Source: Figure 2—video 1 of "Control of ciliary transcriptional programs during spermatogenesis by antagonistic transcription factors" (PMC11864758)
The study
The authors ask what two related nuclear proteins, Xap5 and Xap5l, do during sperm formation in mice. They make mice lacking Xap5l in the whole body, or Xap5 in germ cells only, and compare their testes, sperm and gene expression with those of wild-type mice.

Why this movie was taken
It is the wild-type reference for the sperm motility test; a companion movie shows sperm from Xap5l knockout mice. Sperm were released from the cauda epididymis into human tubal fluid medium at 37 °C for 15 min, then recorded live on a Leica total internal reflection fluorescence microscope. The image is a single greyscale panel; no fluorescent marker or stain is mentioned for this test. In the assay, a sperm counted as motile if its flagellum made any movement during a 10 s observation. Scale bar 20 µm. No clock is printed, and the frame interval and playback speed are not stated.

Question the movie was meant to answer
Do sperm from wild-type mice move, how many of them, and in what way?

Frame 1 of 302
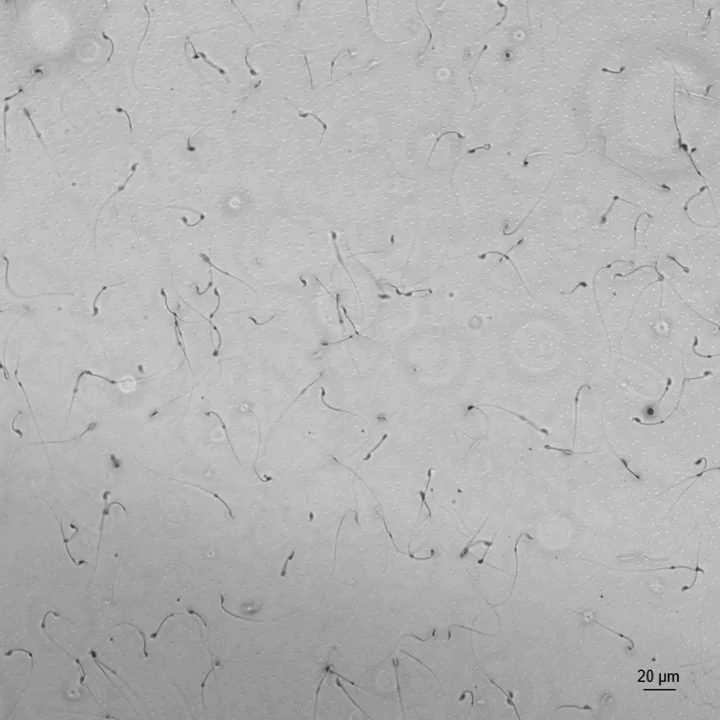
These are mature mouse sperm from the cauda epididymis, seen unlabelled by their own optical density. Each cell has a compact, hooked head carrying the condensed genome, a thicker midpiece wrapped in mitochondria, and a long, thin principal piece. In the frame, the dense stretch behind many heads runs roughly 20 µm, as expected for a mouse midpiece, before the tail thins and fades. Some cells have a bead-like swelling at the far end of this stretch, probably a retained cytoplasmic droplet, though overlapping heads can look similar.

From other work, axonemal dyneins burn ATP to slide microtubule doublets and bend the flagellum. Sperm are stored quiescent; on release, bicarbonate raises cAMP through soluble adenylyl cyclase and PKA speeds the beat, while calcium shapes the bends. Fifteen minutes in medium should allow activated motility, but is early for full capacitation.

The movie tests whether wild-type spermatogenesis has delivered working flagella, setting the reference for the Xap5l knockout. Dozens of sperm lie scattered, some crossing or clustered, with midpieces ranging from straight to strongly arched. These shapes fit flagella caught mid-beat, but immobile sperm can also be bent, and faint tails may be out of focus or moving. One frame cannot tell which cells are motile.

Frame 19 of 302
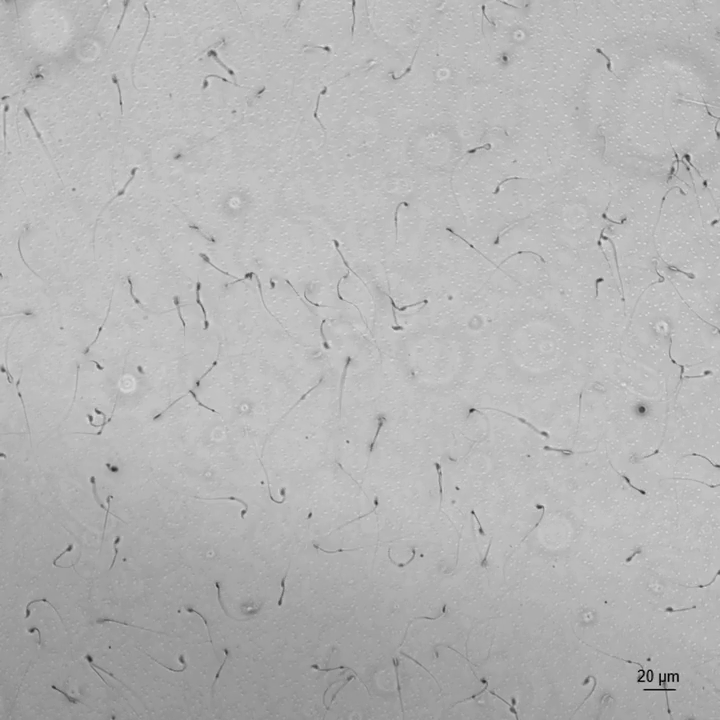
Most of these wild-type sperm are motile: their flagella bend and reshape, and many heads have moved to new places while a few neighbours stay put, which rules out bulk drift. A sperm left of centre in the lower half arches its midpiece one way, then the other, while its head shifts only several micrometres. Reversing bends fit dyneins on opposite sides of the axoneme taking turns to slide doublets, with bicarbonate-driven cAMP and PKA probably sustaining the beat.

A minority, including one straight-tailed cell and one gently curved cell near the upper left, barely change. They may be dead, quiescent or stuck to the glass, but the assay scores each over 10 s. Change between frames is uneven, so beat frequency cannot be read, and crowded cells cannot be traced reliably enough to give speeds.

The bead at the midpiece end stays in place on that curved still cell, which strengthens the cytoplasmic-droplet reading over a chance overlap.

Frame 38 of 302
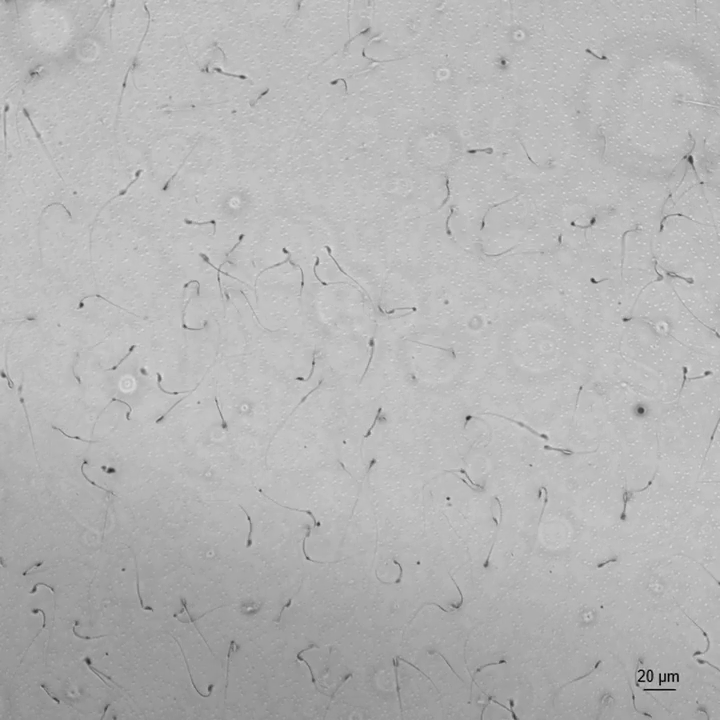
Wild-type flagella now show two ways of swimming with the same motor. Below the centre of the field, one sperm swings its midpiece from hooked to nearly straight to bent the other way, and its head advances by about one midpiece length. Repeated bend reversal with net advance supports coordinated dynein switching over a passive flex, since waves pushed tailward drive the cell head-first.

A sperm just above it tilts from side to side as a stiff bar, yet it creeps about 9 µm and passes a speck of debris instead of being held by it. Its hooked head lies at the trailing end, with the thin principal piece leaving beside it, so the flagellum is probably folded back at the midpiece end into a hairpin, with the fold leading. In other work, mouse sperm with such hairpins move backward, their midpiece immotile and their principal piece still beating (PMC9941515). The assay scores such a cell as motile although it gains little ground, so percent motile and effective swimming are separate measures.

The straight-tailed cell near the upper left remains still. The curved, droplet-bearing one shifts only slightly, which could be a weak beat or a passive push.

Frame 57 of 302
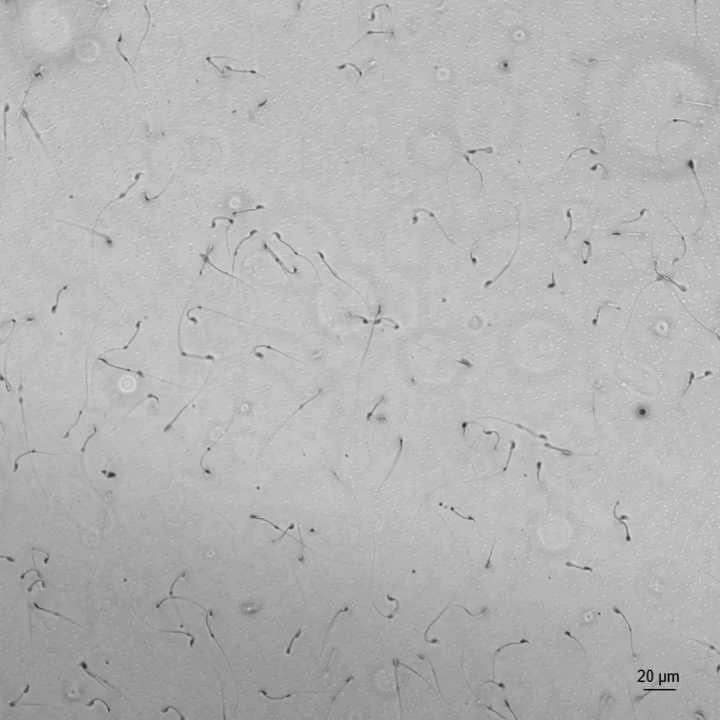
Immotile and active wild-type sperm separate more clearly now. Most flagella keep re-bending, and swimmers rearrange the field, while a minority hold one shape. Two cells strung together right of centre stay nearly in place, one keeping a long, curved tail throughout, so a bent flagellum does not mean a beating one. Their axonemes may lack usable ATP or dynein activation, or the cells may be dead or stuck.

One straight-tailed cell left of centre slides about 7 µm without bending. Loose specks and the curved, droplet-bearing cell creep the same general way by a few micrometres, while glass-bound marks stay put. A slow drift of the fluid, with stirring by swimmers on top, probably carries it, which favours the passive explanation for the droplet-bearing cell's earlier shift.

Near the left edge, probably one tethered sperm alternates between arched and nearly straight midpieces without leaving, so its dyneins are still switching.

Several active cells hook the midpiece deeply. Calcium entry through CatSper produces deep, asymmetric bends in hyperactivated sperm, but snapshots this sparse cannot distinguish that from a vigorous activated beat.

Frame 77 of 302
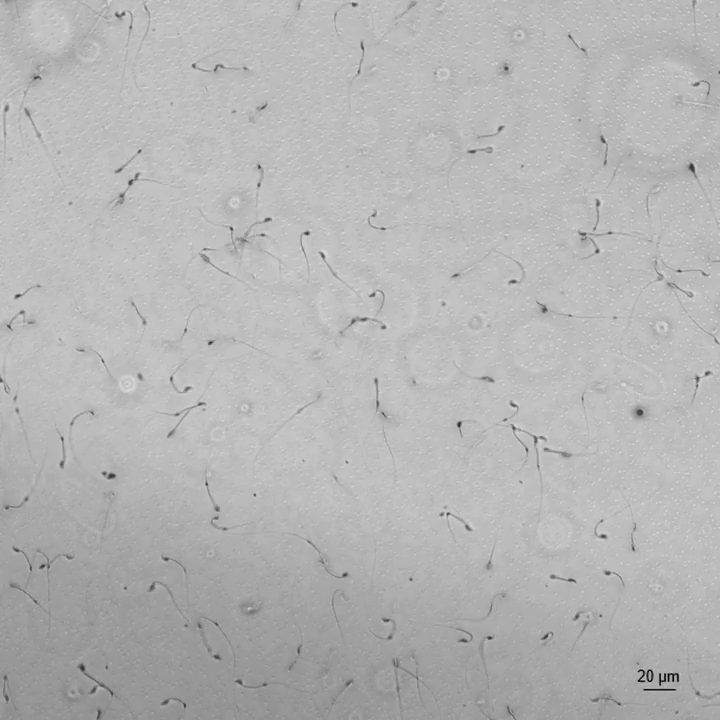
Wild-type flagella continue to convert bending into travel, and one sperm shows the link clearly. Near the left edge, probably the same cell throughout swings its head from one side of its path to the other while advancing about 20 µm. The midpiece bends one way and then the other, so the front of the cell recoils against each wave, and the alternating turns largely cancel into forward progress. A flagellum locked in a one-sided bend would tend to circle instead.

Above and left of centre, several swimmers now cross at one spot, their heads splaying apart. They may be sticking together or to debris, but a chance crossing is also possible, since the cells have kept rearranging.

The two straight-tailed cells left of centre barely move or bend even as a swimmer crosses one of them. They are probably dead, quiescent or stuck. The tethered sperm at the left edge keeps reshaping in place, which strengthens the reading of an active but held flagellum.

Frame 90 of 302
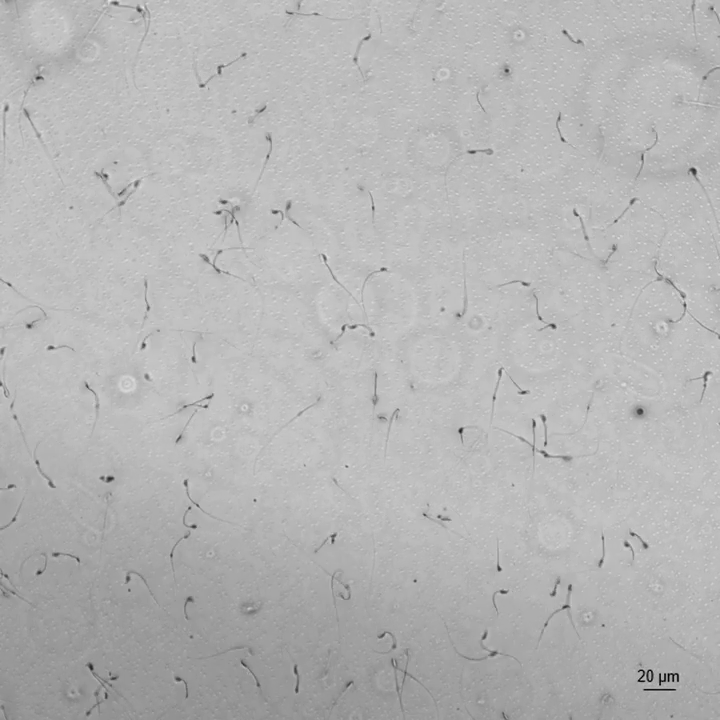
Crowded wild-type sperm keep beating, but contact now limits how far some of them travel. The cluster above and left of centre persists and keeps rearranging, with heads and midpieces pointing in new directions, while the group ends roughly 15 µm from where it began. That weakens the chance-crossing reading. The sperm are probably adhering to one another or to shared debris, so their thrusts partly cancel, although members may have joined or left unseen. In other work, mouse sperm in culture medium can agglutinate, so clustering need not mean a motor defect.

Just above the cluster, what is probably one sperm hooks its midpiece, reverses the bend and advances nearly 20 µm head-first, then slows while still flexing. Weaker bends, contact with the glass or movement out of the focal plane could explain the slowing.

The two straight-tailed cells left of centre still do not beat, even with a swimmer lingering against one head. Their persistent stillness favours immotility over a brief pause.

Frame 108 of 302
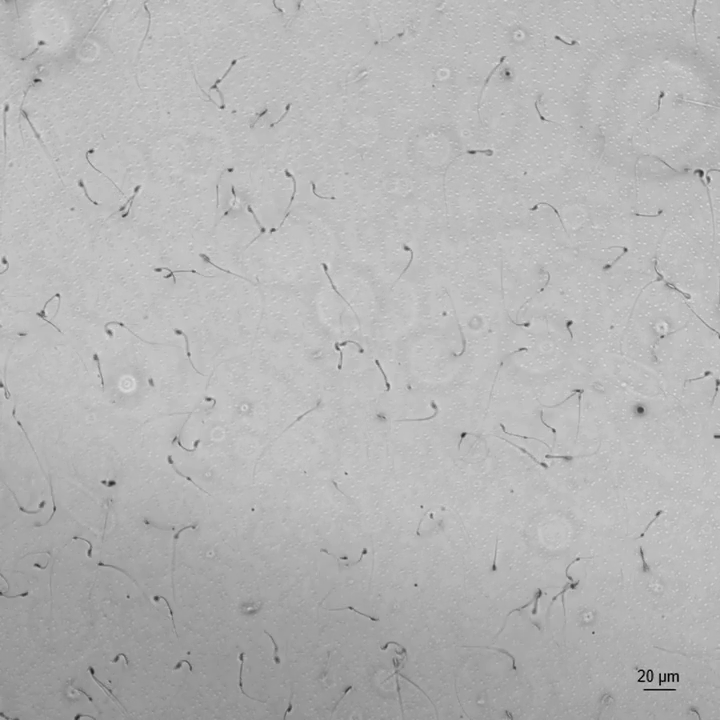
Wild-type sperm can leave a crowd, so the contact that held them back was at least partly reversible. The cluster above and left of centre has loosened, and its active members are now spread over about 40 µm. This favours weak, temporary adhesion or crossing paths over permanent binding. The small rounded body exposed among them has kept its place on the glass since the start, and the crowd first formed over 20 µm away from it, so it probably did not gather them, although individual cells cannot be followed through the tangle.

Near the centre, the stiff, hairpin-like sperm rocks its nearly straight midpiece from one tilt to the other while it creeps about 10 µm onward, fold first. It has now left well behind the debris it once lay beside, so it is free. A motile principal piece pushing a stiff, folded front would explain slow progress without midpiece bending.

Right of centre, active sperm repeatedly hook and straighten around two cells that stay nearly fixed, one with a looped tail. Nearby swimming does not restart them, and their still, curved flagella again show that shape alone does not report motility. The two straight-tailed cells left of centre also remain without a beat.

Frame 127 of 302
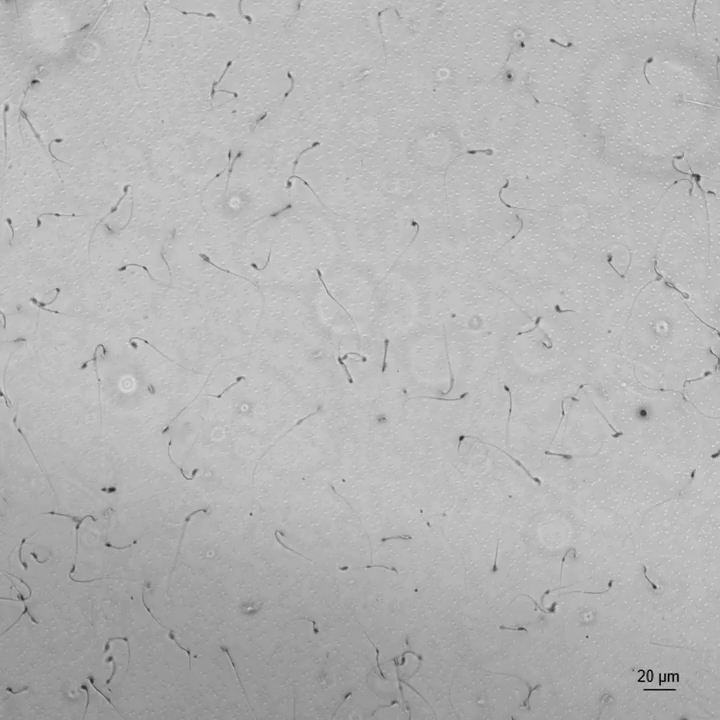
Symmetric beating carries one wild-type sperm well clear of its neighbours. In the lower right, it advances about 30 µm head-first while its midpiece arches, straightens and hooks before extending again. Bends to alternating sides that largely cancel fit activated progressive motility better than the circling or thrashing typical of hyperactivation. Just below it, another sperm swings from side to side but gains less ground, so beating and progress again come apart.

The strung pair right of centre pivots slowly about one end by roughly 10 µm without re-bending. Loose specks creep the same general way by 2–4 µm, so this one-way movement looks passive: slow drift of the fluid probably contributes, and active neighbours could supply the rest. A straight-tailed cell farther down stays still throughout, adding to the immotile minority.

The former cluster above and left of centre has spread farther, leaving the rounded body without heads against it, so any adhesion was weak. The clump near the upper right edge keeps its centre while flagella around it reshape, which suggests firmer attachment there.

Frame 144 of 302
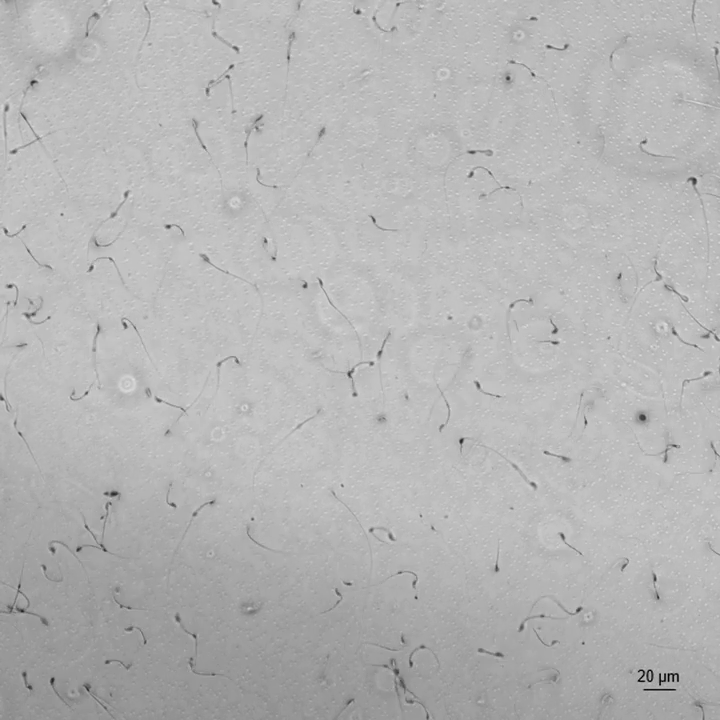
A beating wild-type flagellum can be held beside an immotile cell without restarting that cell's beat. Left of centre, a sperm repeatedly swings its midpiece from a hook to nearly straight and back, while the rear of its dense region stays near the midpiece of a cell with a long, unbending tail. Its tail is probably caught on the still cell or the glass. The head of the still cell shifts only a few micrometres here, but it had slid about 20 µm earlier, so it is probably held loosely and is inactive, not glued down.

Just below, what is probably one swimmer advances about 20 µm head-first on alternating bends, then stalls while still reshaping. The stall is therefore unlikely to be motor failure; drag from nearby flagella or the glass is more likely.

The clump near the upper right edge has thinned to mainly one hooked cell with a long tail, so the firmer attachment I suggested earlier does not hold for most members. The droplet-bearing cell left of centre remains without a beat.

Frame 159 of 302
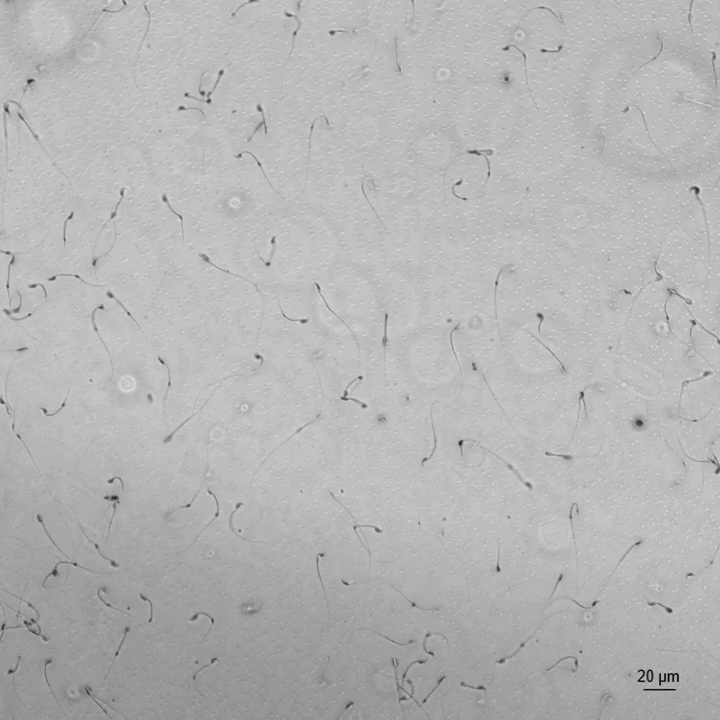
Activated beating continues in most wild-type sperm, and one held cell now tugs its immotile partner. Left of the field's centre, a sperm probably caught by its tail beside that cell uncurls from a deep hook, points its head away and pulls. The partner's head is drawn several micrometres toward it, then settles back about 10 µm as the pull slackens, and its straight tail swings without forming a bend of its own. The two cells are therefore probably linked, and the partner is inert and only loosely held. The active cell's head broadens and pales, then becomes narrow and dense again, so it is probably rolling about its long axis or tilting out of focus. In other work, many mouse sperm roll as they swim, which evens out an asymmetric beat (PMC4354980).

Above this pair, several sperm gather with their heads within about 20 µm. A neighbour reverses its bends while advancing roughly 10 µm to their edge. This fits chance encounter followed by weak adhesion, although debris could also hold them.

The long-tailed cell near the upper right edge keeps its shape, so it joins the probable immotile minority.

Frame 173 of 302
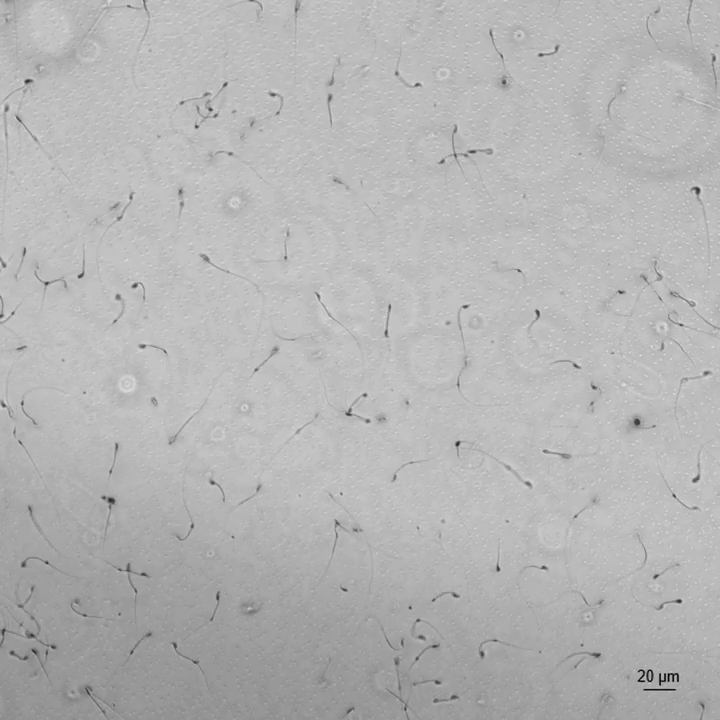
Wild-type motors keep switching even in sperm that make little headway, so active beating again outnumbers successful travel. Left of centre, what is probably one sperm hooks its midpiece, extends it, then hooks again as its head sweeps about 15 µm side to side and returns near its start. Its dyneins are probably still alternating while the glass or a neighbour holds its tail. Higher up, another sperm straightens, hooks, then straightens again within about 10 µm. Its head and midpiece then blur and stay nearly in place, so it has probably tilted or rolled out of focus, rather than lost power.

The droplet-bearing cell nearby creeps roughly 5 µm with its long tail still curved while swimmers pass, again favouring passive displacement. The gathering above it remains centred on nearly the same spot as its midpieces re-bend and tangle. That persistence supports adhesion or shared debris over a chance crossing, though the earlier cluster shows such contacts can loosen.

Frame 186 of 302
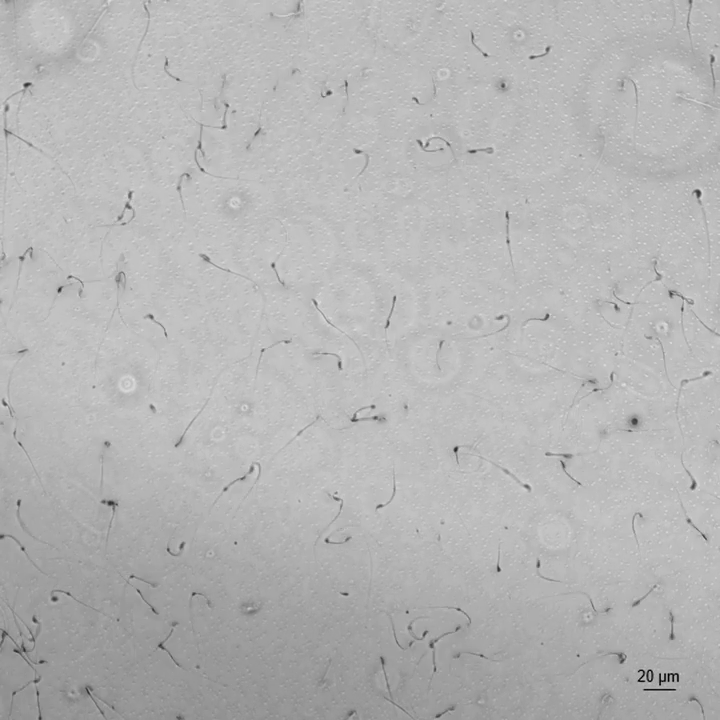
Activated swimming persists in most wild-type sperm, and one cell adds evidence that blurring need not mean lost power. Right of centre, what is probably the same sperm throughout tilts one way, hooks its midpiece, tilts the other way, then returns, advancing about 20 µm. Its head pales and blurs during the opposite tilt and is sharp again afterward, so it probably rolled or left the focal plane while dyneins kept switching sides. It ends beside a tightly folded cell that has held its shape and place. The nearby strung pair and straight-tailed cell also stay put despite this traffic, which fits an immotile, attached minority.

The gathering near the top, left of centre, has opened out, its heads now spread over roughly 40 µm or more. I leaned too far toward lasting attachment there: brief adhesion or repeated crossings explain it better. In the crossing right of this group, active cells reshape around one nearly fixed sperm, so even sperm in contact can differ in motor activity.

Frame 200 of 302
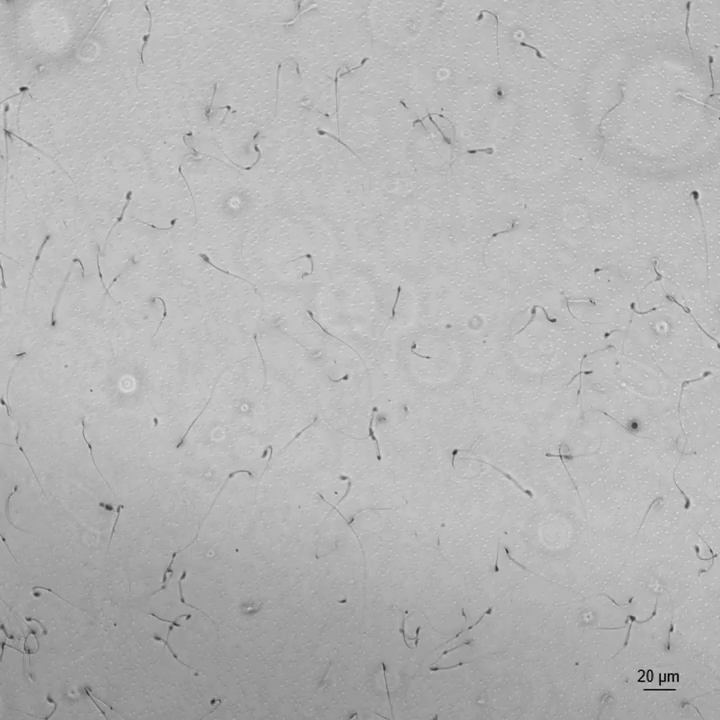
Wild-type flagella keep beating, and the same alternating bends bring travel in one sperm but almost none in another. Right of centre, low in the field, what is probably one sperm arches its midpiece one way, curves it the other, then straightens, ending about 20 µm from where it started. It stops beside a straight-tailed cell that stays put throughout, so swimming power and immobility sit side by side in the same medium. The still cell probably reflects its own inactivity or attachment.

Above right of centre, an isolated sperm is straight, hooks, straightens and bends again within roughly 10 µm. With no neighbour close enough to pull it, dynein switching is the likely driver, and tail contact with the glass probably limits travel.

The tightly folded cell tips briefly while active sperm cross it, then settles back without changing shape. That fits passive jostling of an immotile, partly anchored cell, not revival of its beat.

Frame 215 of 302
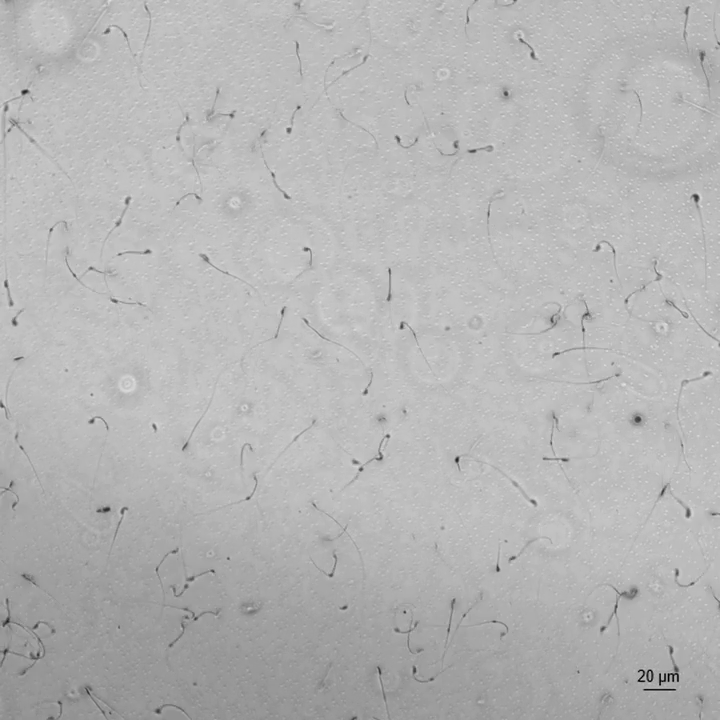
Wild-type sperm keep their motors running through stops and contacts. The swimmer that had halted beside the straight-tailed cell, right of centre and low in the field, leaves that spot. Then either it or another sperm approaches the same cell, hooking one way, arching the other and advancing about 20 µm into an S-shaped flagellum. Opposite bends along one tail fit dynein activity switching sides as waves travel. The still cell does not respond.

Above it, what is probably one flagellum curls and straightens while crossing a short, rigid-looking cell, which holds its place and angle. The held sperm is active; its neighbour is probably immotile and attached.

The far end of the strung pair pivots only about 6 µm, steadily and without re-bending. Several loose specks elsewhere creep the same general way by 1–3 µm, while a dark round body nearby is nudged a few micrometres the other way. Slow shared drift with local pushes from swimmers explains both, and supports the passive reading.

